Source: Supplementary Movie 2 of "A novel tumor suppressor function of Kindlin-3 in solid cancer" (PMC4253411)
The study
The authors lower or raise Kindlin-3, a protein that binds integrins and takes part in their activation, in human melanoma and breast cancer cell lines, and test how the cells behave in culture and in mice.

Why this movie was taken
It shows live SKMEL28 human melanoma cells with Kindlin-3 knocked down (labelled shRNA in the frames; the paper's figure legend says siRNA). A separate movie shows control cells. Red is RFP-actin (CellLight BacMam), which reports actin; brightness differs between cells. Single panel, widefield live-cell recorder (Nikon BioStation), 20x or 40x objective. Imaging began about 30 min after plating, with one frame every 3 min, stated as 24 h in total; the period covered by this file is not certain and no clock is visible. A 10 µm scale bar is at bottom left.

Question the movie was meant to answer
How do the shape, actin organisation, attachment and movement of Kindlin-3-knockdown cells behave over time after plating?

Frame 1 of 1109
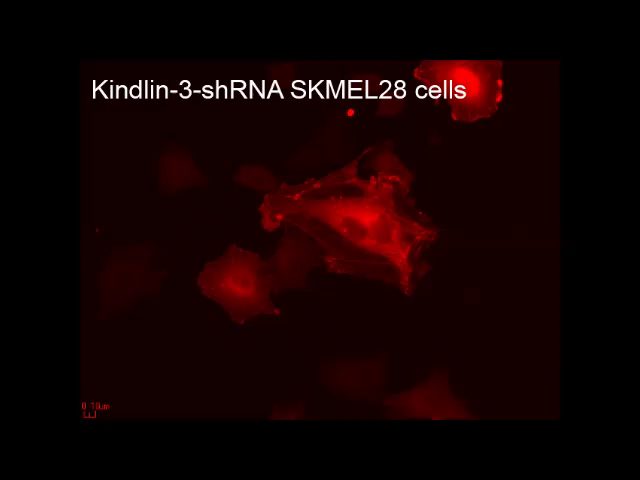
These melanoma cells hold the substrate through integrins, transmembrane receptors that bind matrix outside and couple to actin inside. Talin and kindlins bind integrin β tails and promote activation and clustering; the linked actin then pushes the edge out as lamellipodia and, with myosin II, pulls on adhesions through stress fibres. Kindlin-3 is best known from blood cells, while many adherent cells rely on Kindlin-2, so lowering it here tests whether it supports or restrains attachment and movement in melanoma. Remaining Kindlin-3 or Kindlin-2 could mask an effect.

The cells are already attached and spread. The large central cell, or overlapping group, spans over 100 µm, and two dark areas in its bright body are probably nuclei, from one binucleate cell or two cells. RFP-actin forms straight bundles along inward-curved edges between pointed corners, the shape expected when contractile actin pulls between anchored sites. Actin-rich patches at these corners are probably ruffles or adhesion-linked actin; without an adhesion marker I cannot separate them. The smaller neighbour is polygonal, with actin spots around its margin and no obvious long bundles. Faint cells probably express less reporter, so dimness does not mean less actin. So knockdown has not abolished spreading; movement cannot be judged yet.

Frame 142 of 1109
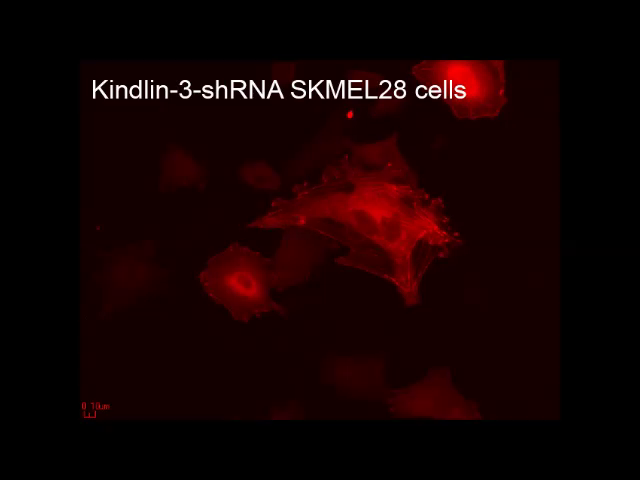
The large cell is redistributing protrusion and tension rather than travelling. Its broad left end loses its ruffle and narrows, yet the tip first lengthens by roughly 15 to 20 µm as a thin process before shortening a little. Protrusion there has thus probably focused into one narrow tip, while an actin-rich patch at the arm's lower edge remains as a likely anchor. Along the upper margin the ruffle lies over a dimmer neighbouring cell and dies down, while the right side becomes active, where a small actin ring appears and is later gone. This is probably a circular ruffle or macropinocytic cup, though no uptake is shown.

By now curved actin bundles run parallel to the upper edge behind many small protrusions, resembling transverse arcs built as myosin II gathers lamellipodial actin. Straighter bundles converge on the lower corner, which has lengthened between deeply concave edges, suggesting continued anchorage under load.

The two presumed nuclei stay paired and shift only about 10 µm, favouring one binucleate cell without proving it. The polygonal neighbour stays put. Knockdown therefore leaves ruffling and bundle assembly possible; whether it limits net movement needs the control.

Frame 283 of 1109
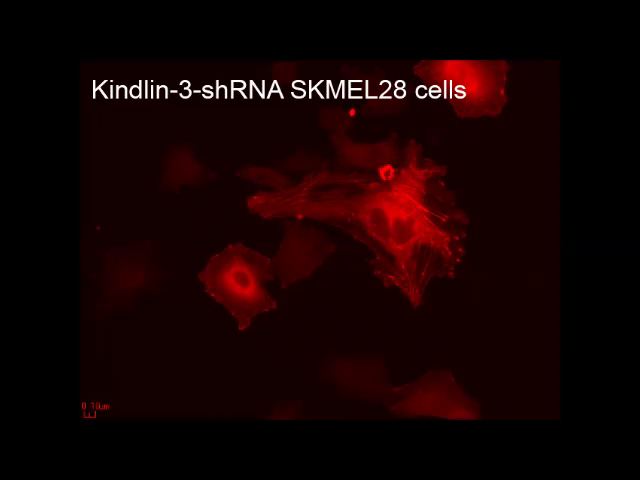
The large cell is reorganising into competing protrusive ends while its body barely travels. The tapered left end broadens again as a thin ruffling sheet fills its upper side, and it becomes blunt while its tip stays within about 10 µm. Its anchorage there has persisted through both shapes. Protrusion also builds at the upper-right margin, while the thin sheet along the middle of the upper edge withdraws, leaving a smoother concave edge and parting from the dimmer neighbour it had overlapped.

Longer actin bundles now run along the left arm, and straight bundles fan toward the right margin. This probably reflects myosin II tension between anchored ends. The side lobe next to the lower corner retracts, leaving short, actin-rich spikes, while the corner itself holds, as expected if adhesions release locally. The paired nuclei shift only about 10 µm.

A bright ring, roughly 14 µm across, appears late at the upper edge. It may be a circular dorsal ruffle, but attached debris remains possible.

The polygonal neighbour exchanges one small corner protrusion for another without moving its nucleus. Knockdown cells can thus remodel adhesion and actin; these two show little net movement.

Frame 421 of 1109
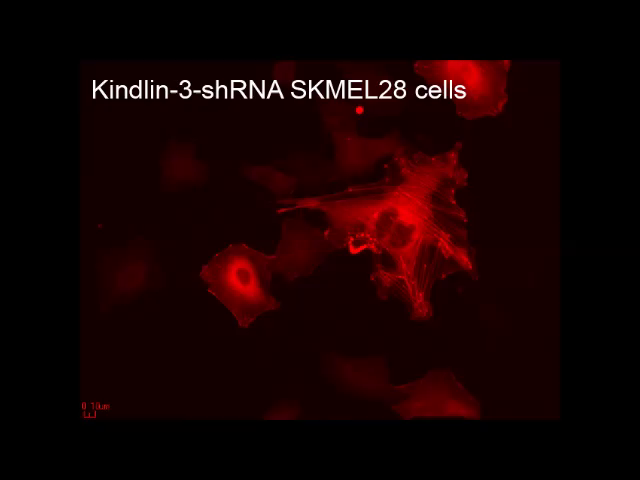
The large cell now gives up its left anchorage and begins to look polarised, with a retracting tail and protrusive right side. The blunt left end loses its ruffle, then thins to a narrow, bundle-filled tail whose tip withdraws about 25 µm. The withdrawal is gradual rather than a snap, suggesting that adhesions there release or slide step by step under actomyosin pull. Meanwhile the upper-right and lower-right corners extend, with long bundles crossing behind the flatter margin between them. The lower corner also advances, by roughly 10 µm. The paired nuclei move less than 10 µm and press closer together, so this is still mostly a change of shape.

The ring on the upper edge soon vanishes, which favours a transient ruffle over firmly attached debris. Late on, a curved actin-rich ruffle with nearby spots forms at the formerly concave lower edge, so protrusion is not confined to the right side. The polygonal neighbour remains in place, changing only at its corners.

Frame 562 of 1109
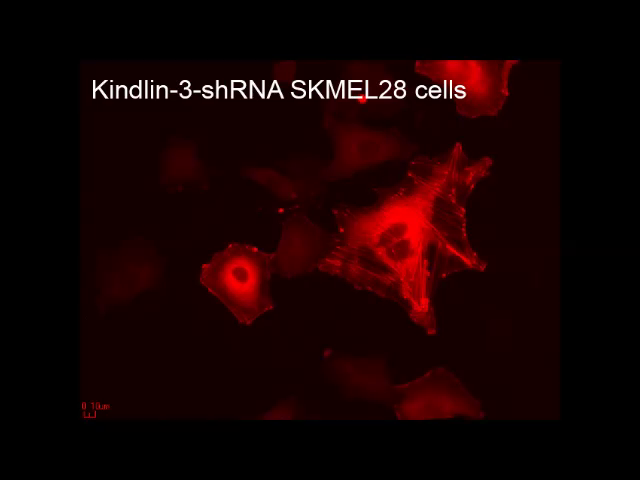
The large cell has finished releasing its left tail, yet it becomes multipolar again instead of moving off to the right. The tail collapses early by roughly 50 µm, leaving a thin strand and an actin-bright spot near the old tip that persists. These are probably a retraction fibre and attached membrane, suggesting that some adhesions held while the cell body pulled away.

The lower-left ruffle breaks up as protrusions fill the concave edge with a broad lamella, soon crossed by actin bundles. Protrusive actin is thus probably being reorganised into contractile bundles there. The lower corner advances about 10 to 15 µm with thickening bundles behind it, while the right margin curves inward between extended corners, consistent with anchored tension. Brief ruffle-like rosettes appear inside the right side, then near the lower corner.

The paired nuclei rotate but shift only about 10 µm, so the polarity I described earlier was transient. The polygonal neighbour stays put.

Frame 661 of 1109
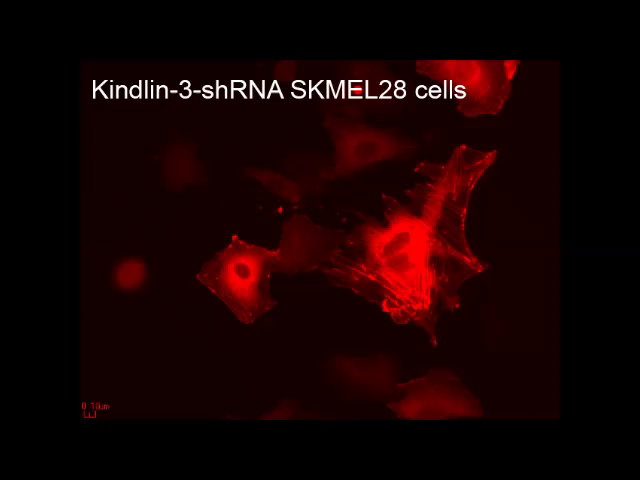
The large cell is shifting activity toward its lower end: the upper-left margin withdraws by roughly 25 to 30 µm, leaving spikes and a few actin spots, while the paired nuclei follow by about 10 µm. The lower tip extends about 10 µm but narrows. Bundles along the lower-left lamella and behind the lower corner become more prominent, probably because myosin II gathers actin there as upper-left adhesions release, although the rising reporter signal also makes them easier to see. Ruffle-like rings appear beside the bundles and then below the nuclei, flank the bundles on both sides and finally cluster at the lower-left margin. This repeated turnover favours dorsal ruffling or macropinocytosis, though uptake is not shown. Both right-hand anchors hold across a smoother concave edge, so the cell remains stretched rather than migrating freely.

At the far left, a faint spread cell abruptly rounds up late, to about 30 µm across. This may be mitotic entry, but detachment or death is possible; its thicker shape would itself brighten the widefield signal. The polygonal neighbour sharpens its upper corner without displacing its nucleus.

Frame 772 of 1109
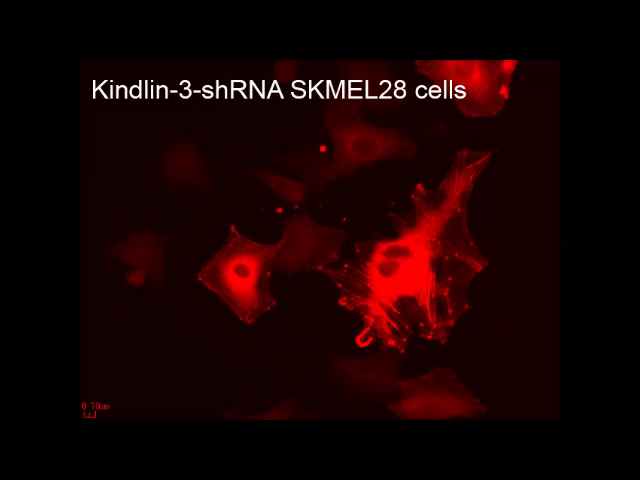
The large cell is now building a broad protrusive front at its lower end, and its body follows slowly. The lower-left ruffle spreads into a thin lamella, moving that margin about 25 µm downward, and the narrow lower tip disappears as a separate spike. Actin bundles soon span the new lamella from the dense cell body to spots at its rim, probably as myosin II loads new adhesions. The front does not stay uniform: a notch divides it into two bundle-rich lobes, and ruffling ends as a hooked fold at the lower left. The upper-right arm narrows but stays attached, the right corner holds, and a small actin-tipped protrusion regrows beside the arm. The nuclei shift only 5 to 10 µm, so anchorage in several directions probably still limits travel.

The rounded far-left cell is probably dividing: it stretches into two lobes, then resolves into one part that spreads again and a compact body about 15 µm across that stays rounded beside it. The two-lobed stage makes death or simple detachment less likely, but without a DNA marker I cannot confirm two daughters, and a rounded fragment remains possible. The polygonal neighbour extends its upper corner about 10 µm while its nucleus stays put.

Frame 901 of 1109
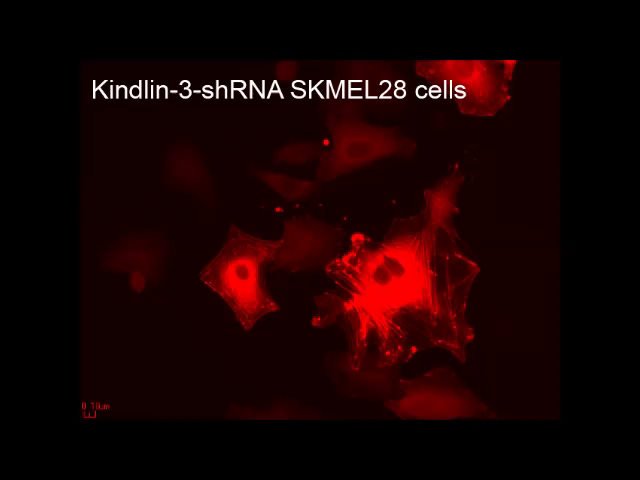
The large cell is now releasing its upper-right anchor while its lower and left sides keep protruding, so it begins to shift as a whole, though slowly. The arm's tip frays into thin strands early, then withdraws in total by roughly 30 µm, with faint remnants beyond it. This again suggests adhesions giving way stepwise under actomyosin pull. A thin sheet fills the concave margin beside the arm, and both lower lobes advance about 20 µm, the left one reaching and beginning to overlap a faint neighbour below it. Long bundles now run from the arm's base toward the lower-right corner, probably carrying load between old and new anchors.

Ruffling relocates again: the hooked fold dissolves, a convoluted ruffle appears left of the nuclei, then activity moves up that flank and ends in a knob-like ruffle at the upper left. This probably reflects Rac-driven actin assembly moving around the edge rather than settling into one front. The nuclei rotate and shift only about 5 to 12 µm.

The polygonal neighbour only remodels corners. At the far left, the compact body stays rounded against the re-spread part, so if they are daughters, only one has flattened.

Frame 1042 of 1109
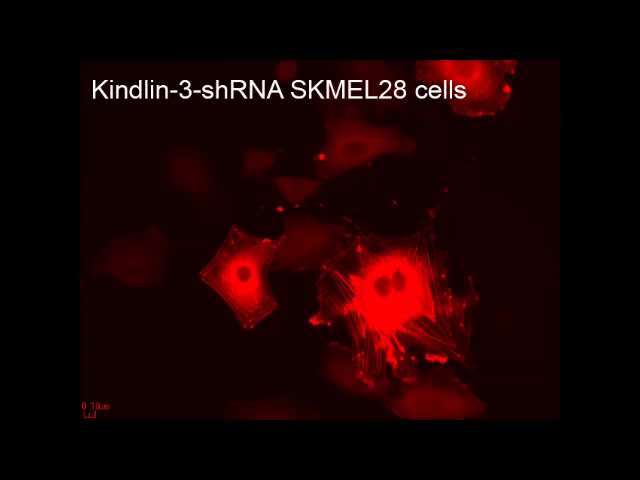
The large cell completes its upper-right release and shifts its load toward the lower side. The arm thins, then collapses by roughly 50 µm, leaving a broken trail of actin-bright spots, probably membrane still stuck at old adhesions. The right corner then gives way and its thin lamella frays into spikes. Meanwhile the lower-left lobe advances about 15 µm further across the faint neighbour it had met, and that neighbour's visible part narrows, so contact has not stopped the advance. Bundles fan densely into both lower lobes, as expected if myosin II tension now acts on anchors there. The paired nuclei follow by about 10 µm, continuing their slow drift.

The upper-left knob first opens into a fan-shaped ruffle, then withdraws to a few spots, so that protrusion was probably not stabilised by lasting adhesion. A curved ruffle later forms between the lower lobes and ends as a ribbon near the margin.

The far-left cell's compact body flattens until one outline remains, so the two parts have either fused or overlap too closely to separate. A small faint cell above moves about 35 µm, so the rate of travel varies between cells under knockdown. The polygonal neighbour stays put.

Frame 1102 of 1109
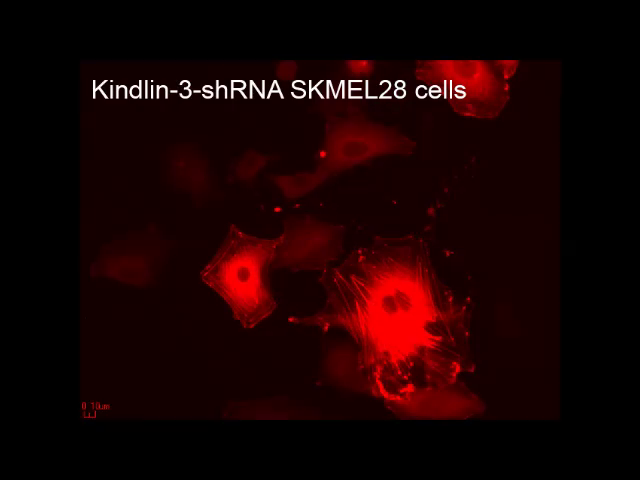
The large cell is now carrying its body toward the ruffling lower end, and faster than before: the paired nuclei drift steadily by nearly 20 µm in roughly half the frames of earlier intervals. This follows the loss of the upper-right arm and right corner, and fits the idea that opposing anchorage had slowed it. The trail of actin spots persists and gains a new group where the right corner was.

At the front, the ribbon ruffle repeatedly folds and re-forms. In the middle of the front the long bundles give way to convoluted ruffles around dim gaps, probably as tensed lamella yields to renewed Rac-driven assembly, while bundles remain on both flanks. The lower margin advances only about 10 µm, so the body is partly catching up. It also comes up against a second, brighter neighbour below, where contact may be slowing the edge. The left protrusion narrows into an actin-tipped spike nearly 20 µm longer, while a thin sheet persists along the rear, so polarity remains incomplete.

The polygonal neighbour stays put. Knockdown thus permits adhesion turnover and slow travel here; whether it reduces speed or persistence needs the control movie.

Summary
Integrin adhesions anchor these melanoma cells, actin assembly pushes their edges out, and actin bundles, probably contracted by myosin II, pull on the anchors. Times are frame numbers. The file repeats each image about ten times, giving only 111 distinct images: 5.5 h at the stated 3 min each, or about 13 min each if they span 24 h. The cells start attached and spread (frame 1). The large cell, probably binucleate, first redistributes protrusion between several anchored ends (1–283), then withdraws its left tail (283–562), leaving actin spots on the substrate. Protrusion moves toward its lower side, beside ring-like ruffles (661), while two right-hand anchors hold. The lower lobes spread (661–901) and overlap a faint neighbour, the upper-right arm releases, leaving a second trail (901–1042), and the nuclei then drift about four times faster per image toward the ruffling lower end (1042–1102). Net nuclear displacement is roughly 70 µm, about half a cell length. The polygonal neighbour's nucleus moves less than 10 µm. Reporter brightness rises in both cells, and the large cell's body saturates late, so brightness does not measure actin assembly.

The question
Partly answered. Knockdown cells stay spread, form bundles and ruffles, and turn over attachments. The large cell is multipolar, pulled between anchored corners (283, 661), and moves more directly only after its arm releases (1102). In the matching control movie the main cell instead stays rounded in outline, roughly doubles its spread area, fills with long straight stress fibres and ruffles all round its edge; its nucleus shifts only about 5 µm, and no trail is left. This fits knockdown favouring local adhesion release and travel over stable spreading. It is one prominent cell against one: the knockdown neighbour stays put, and a faint elongated control cell moves about 45 µm. Bundles form in both conditions, so their arrangement differs more than their presence. In the separate adhesion movies the knockdown field ends with more gaps, but it also starts sparser. Speed and persistence need more tracked cells, a measured knockdown and an adhesion marker. Initial attachment is not shown here.

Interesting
1. Actin-bright spots persist where the large cell's tail and arm withdrew (661, 901, 1102). They are probably membrane torn off at strong adhesions or on retraction fibres. Migrasomes, which form on retraction fibres where integrins gather [PMC10397319], are possible. The trail is clear, its identity uncertain. Test: stain for integrin, paxillin and tetraspanin-4, and count trails in controls.

2. A faint far-left cell rounds (661), becomes two-lobed, re-spreads with a compact body beside it (772, 901), and ends as one visible outline (1102). Division is likely; its completion is uncertain. Failed cytokinesis leaves binucleate cells and can follow weak adhesion signalling [PMC9406542], which would connect this to the probably binucleate large cell. Confidence in failure is low, since a dim second daughter may overlap the first. Test: film a histone marker and count binucleate cells with and without knockdown.

3. The polygonal neighbour shows bundles along its concave edges by 772–1102, absent at frame 1. Tension may be consolidating its anchors and holding it still. Confidence is moderate, since brighter reporter could reveal existing bundles. Test: traction force microscopy, phalloidin with paxillin staining, and mild myosin II inhibition.

